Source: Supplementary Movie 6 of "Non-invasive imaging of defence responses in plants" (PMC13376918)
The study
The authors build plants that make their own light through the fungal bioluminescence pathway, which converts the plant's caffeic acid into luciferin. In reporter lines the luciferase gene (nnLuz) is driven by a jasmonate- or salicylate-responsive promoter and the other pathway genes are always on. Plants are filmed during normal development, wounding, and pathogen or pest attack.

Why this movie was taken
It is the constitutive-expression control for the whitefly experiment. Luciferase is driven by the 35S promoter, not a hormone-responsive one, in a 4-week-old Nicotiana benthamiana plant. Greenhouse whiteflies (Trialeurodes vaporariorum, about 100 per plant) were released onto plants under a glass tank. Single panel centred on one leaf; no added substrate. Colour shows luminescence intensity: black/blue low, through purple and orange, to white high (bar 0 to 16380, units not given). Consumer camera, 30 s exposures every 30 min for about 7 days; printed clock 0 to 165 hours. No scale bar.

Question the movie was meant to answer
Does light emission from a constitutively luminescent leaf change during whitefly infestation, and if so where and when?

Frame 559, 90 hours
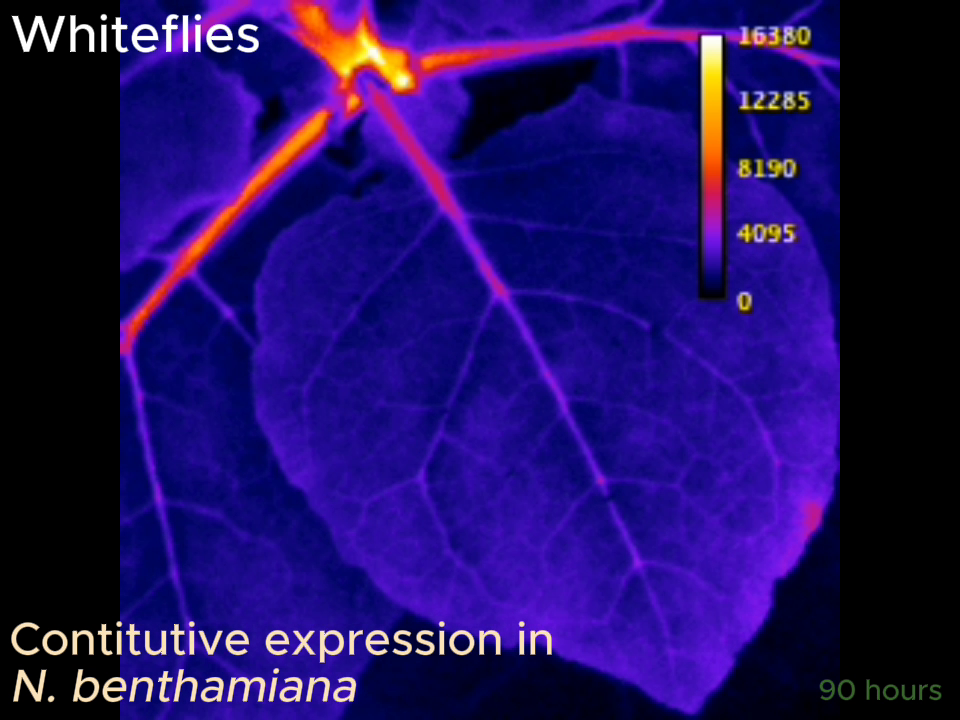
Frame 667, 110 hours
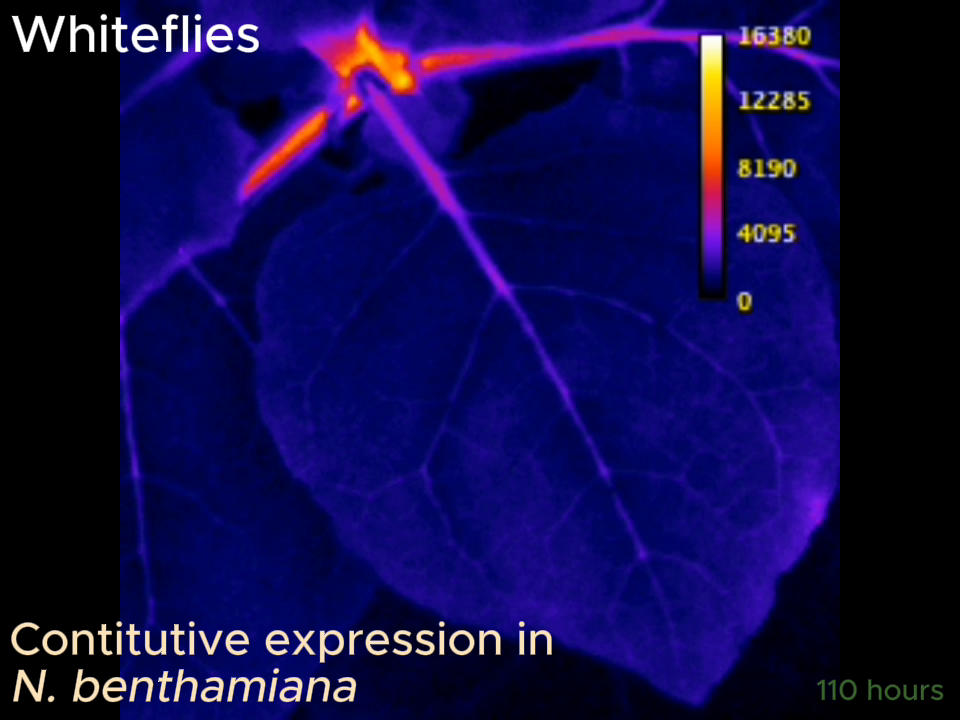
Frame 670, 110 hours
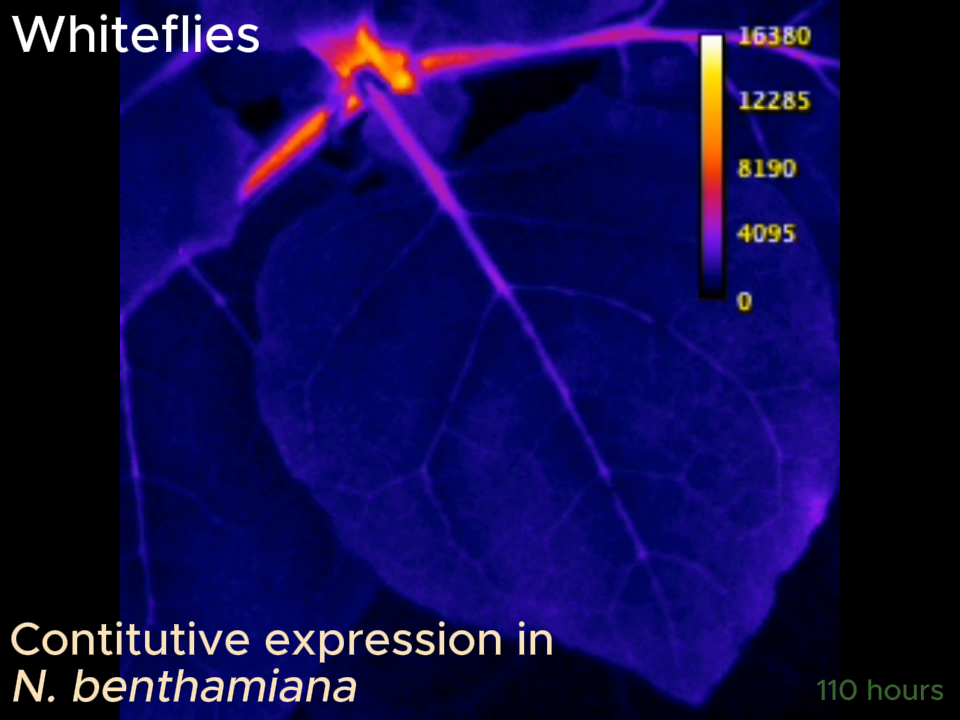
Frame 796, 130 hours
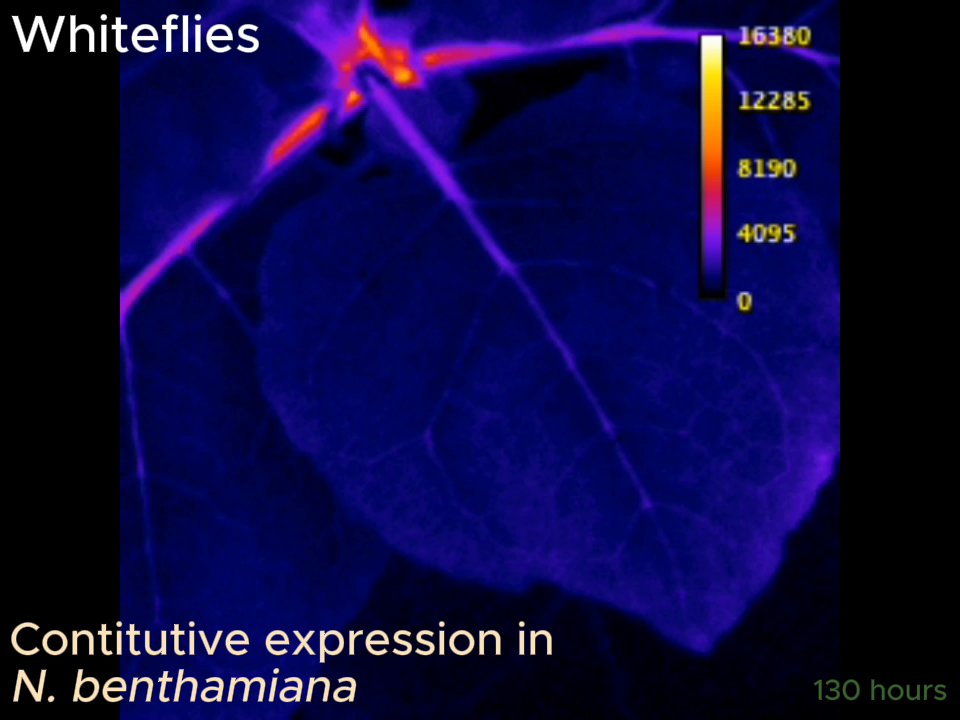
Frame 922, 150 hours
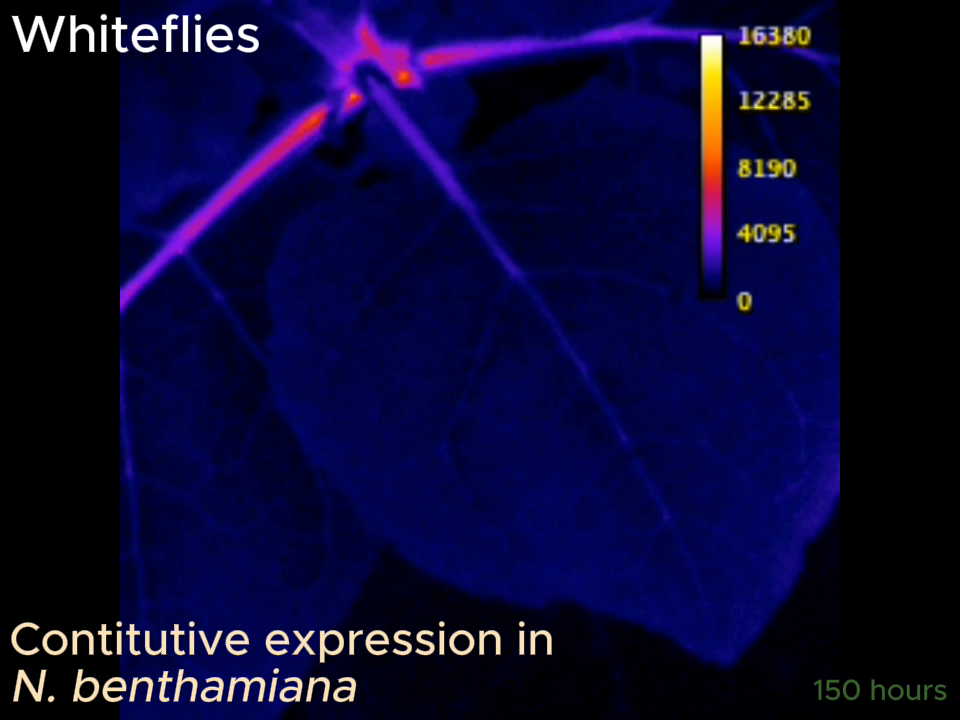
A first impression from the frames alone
The quick daily rises are strongest in veins, which argues against chlorophyll afterglow as their main source. Veins stand out after the rises (frames 546, 690, 833, 977), and the notes put the midrib's proportional gain at about twice the blade's. Since the midrib is already brighter, its absolute gain is larger still. Delayed chlorophyll fluorescence should add most light in chlorophyll-rich mesophyll. A vein-weighted gain fits a multiplicative change in the bioluminescence reaction better, or faster precursor supply in vascular tissue. A constant camera or scatter offset in the dim blade would dilute its apparent proportional gain, so a uniform temperature effect is not excluded. This would narrow an alternative left open in the notes.

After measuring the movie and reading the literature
Daily glow step is not vein-specific
In one constantly glowing Nicotiana benthamiana leaf, brightness jumps by about a tenth at the same hour each day and drops again about 16 hours later, and the midrib jumps by about the same percentage as the blade, so the veins do not tell us where the extra light comes from.

What would settle the source of the daily jumps was not available: a plant without luciferase, a colour filter, a dark frame, a temperature log or the light schedule. What follows separates what the pixels show from what is inferred.

The leaf carries luciferase under the 35S promoter, so its glow should follow substrate supply and reaction conditions. The first reader held that its quick daily rises are strongest in veins and that this argues against chlorophyll afterglow.

The steps are real. After conversion of colour to bar units, this one leaf steps up four times (about 87.5, 111.5, 135.5, 159.5 h) and down four times, about 16 h after each rise. This is probably the chamber lights.

The vein claim holds only in absolute units. In registered frames the midrib gains more units than adjacent blade in 4 of 4 rises, because it is brighter, but a larger fraction in only 1 of 4, and it loses a smaller fraction in 3 of 3 usable falls. Secondary veins exceed adjacent blade in 3 of 4 rises, clearly in two. The twofold midrib gain appears in 0 of 4 fast steps. It comes from adding a slower change over the next hours: midrib +8.0% and blade -0.2% at 111-115 h. That slow rise is absolute on 2 of 4 days, is not seen in Movie 5, and vein contrast also drifts up in quiet windows before the rises, so I do not tie it to lights-on.

Vein preference therefore cannot exclude chlorophyll. Within mesophyll the gain is even nearly flat against baseline, as an added layer would be. Stronger evidence comes from other plants: green leaves should all gain similar units from afterglow or stray light. At 111, 135 and 159 h the main leaf gains 166, 91 and 77 units, Movie 5's shaded leaf 13, 7 and 5, and Movie 9's dim leaf less than one either way. If lighting and units were shared, most of the step needs luciferase; I put this at 60%. Against a general rule, Movie 5's blade, from the same 35S line, shows a clear rise in only 1 of 4 events, with falls of 2-4% in 3 of 3.

Metabolism and temperature cannot be told apart here. The nearest paper opened, PMC10363767, already reports light-dependent daily change in fungal-pathway tobacco, with effects of darkness, sugar and DCMU. What is left as new is the abrupt step in a mature leaf and its tissue breakdown, in one plant. The source paper does not report it; Supplementary Fig. 12B shows this leaf at three times only.

Overall: an ordinary day-night effect, with the proposed vein argument not decisive.

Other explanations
Chlorophyll afterglow or stray ambient light as the main source, 25%. For: confined to blades, flat gain within mesophyll, weak in petiole, locked to a 16:8 h cycle, absent from the gap. Against: midrib gains 2.3-3.6 times the adjacent blade's units in 4 of 4 rises; no 70-165 unit step on Movie 9's leaf or Movie 5's shaded leaf. It survives if those plants were lit, scaled or background-subtracted differently; none of this was tested.
Mixture of both in similar parts, or other, 15%.
Within the reporter-dependent reading, the cause is undecided. Temperature: for, a common fraction and a thin blade stepping more than a thick petiole; untested. Light-driven substrate or energy supply: for, published in tobacco seedlings; untested here. Faster vascular precursor supply for the fast step, about 10%: against, 1 of 4 rises.
Leaf tilt, motion or slow drift of vein contrast as the source of the slow phase, about 60%: quiet windows favour veins too, and the midrib shifts by several pixels at 111-115 h.
Camera pedestal, below 3%: gap unchanged.

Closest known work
Nearest: PMC10363767 (opened). Fungal-pathway tobacco seedlings in 12 h light/12 h dark: luminescence correlates positively with light (Fig. 4h, read as text, figure not seen), falls in continuous dark and with DCMU, rises with sucrose; caffeic acid and hispidin fall accordingly; 37 C cuts signal within 0.2 h. Same: day-night change of constitutive autoluminescence. Left as new here: a step completed within about 0.5-1.5 h in a mature N. benthamiana leaf, with its midrib/blade breakdown, in one plant.
PMC10923510 (passages): says circadian rhythms influence phenylpropanoid metabolism in such imaging; no vein timing.
PMC7164954 (passages): 35S control petunia flowers lack the evening rise of the pODO1 reporter; no leaf veins.
PMC10927554 (passages): dark-frame subtraction and green-channel-only processing in a related study; not stated for this movie.
PMC535552, PMC6530173 (search results only): delayed chlorophyll fluorescence imaging of leaves, basis of the rival.

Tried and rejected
Row-wise midrib tracking jumps to a side vein when the leaf moves (median x 201 to 186 at 126.5 h and 187 to 206 at 137 h); replaced by registered masks. Percentile bins sorted on the same frames risk regression to the mean; repeated with bins from an earlier independent window. In a check, straight-line fits of gain on baseline gave slopes 0.064-0.099 with intercepts 4-39 units for the rises, and slopes -0.020 to -0.088 with intercepts -27 to -135 for the falls: neither pure proportion nor pure offset, so not used to decide. An all-frame registration returned nothing. A Movie 5 corner patch proved to be caption text (constant about 2,900). Movie 4 blade and upper leaf, and Movie 12 spots and bright leaf, vary too much (quiet sd 13-19%) to test a 10% step. Movie 12 blade is too dim. The idea that the slow vein phase is triggered by lights-on was lowered after comparing with quiet windows.

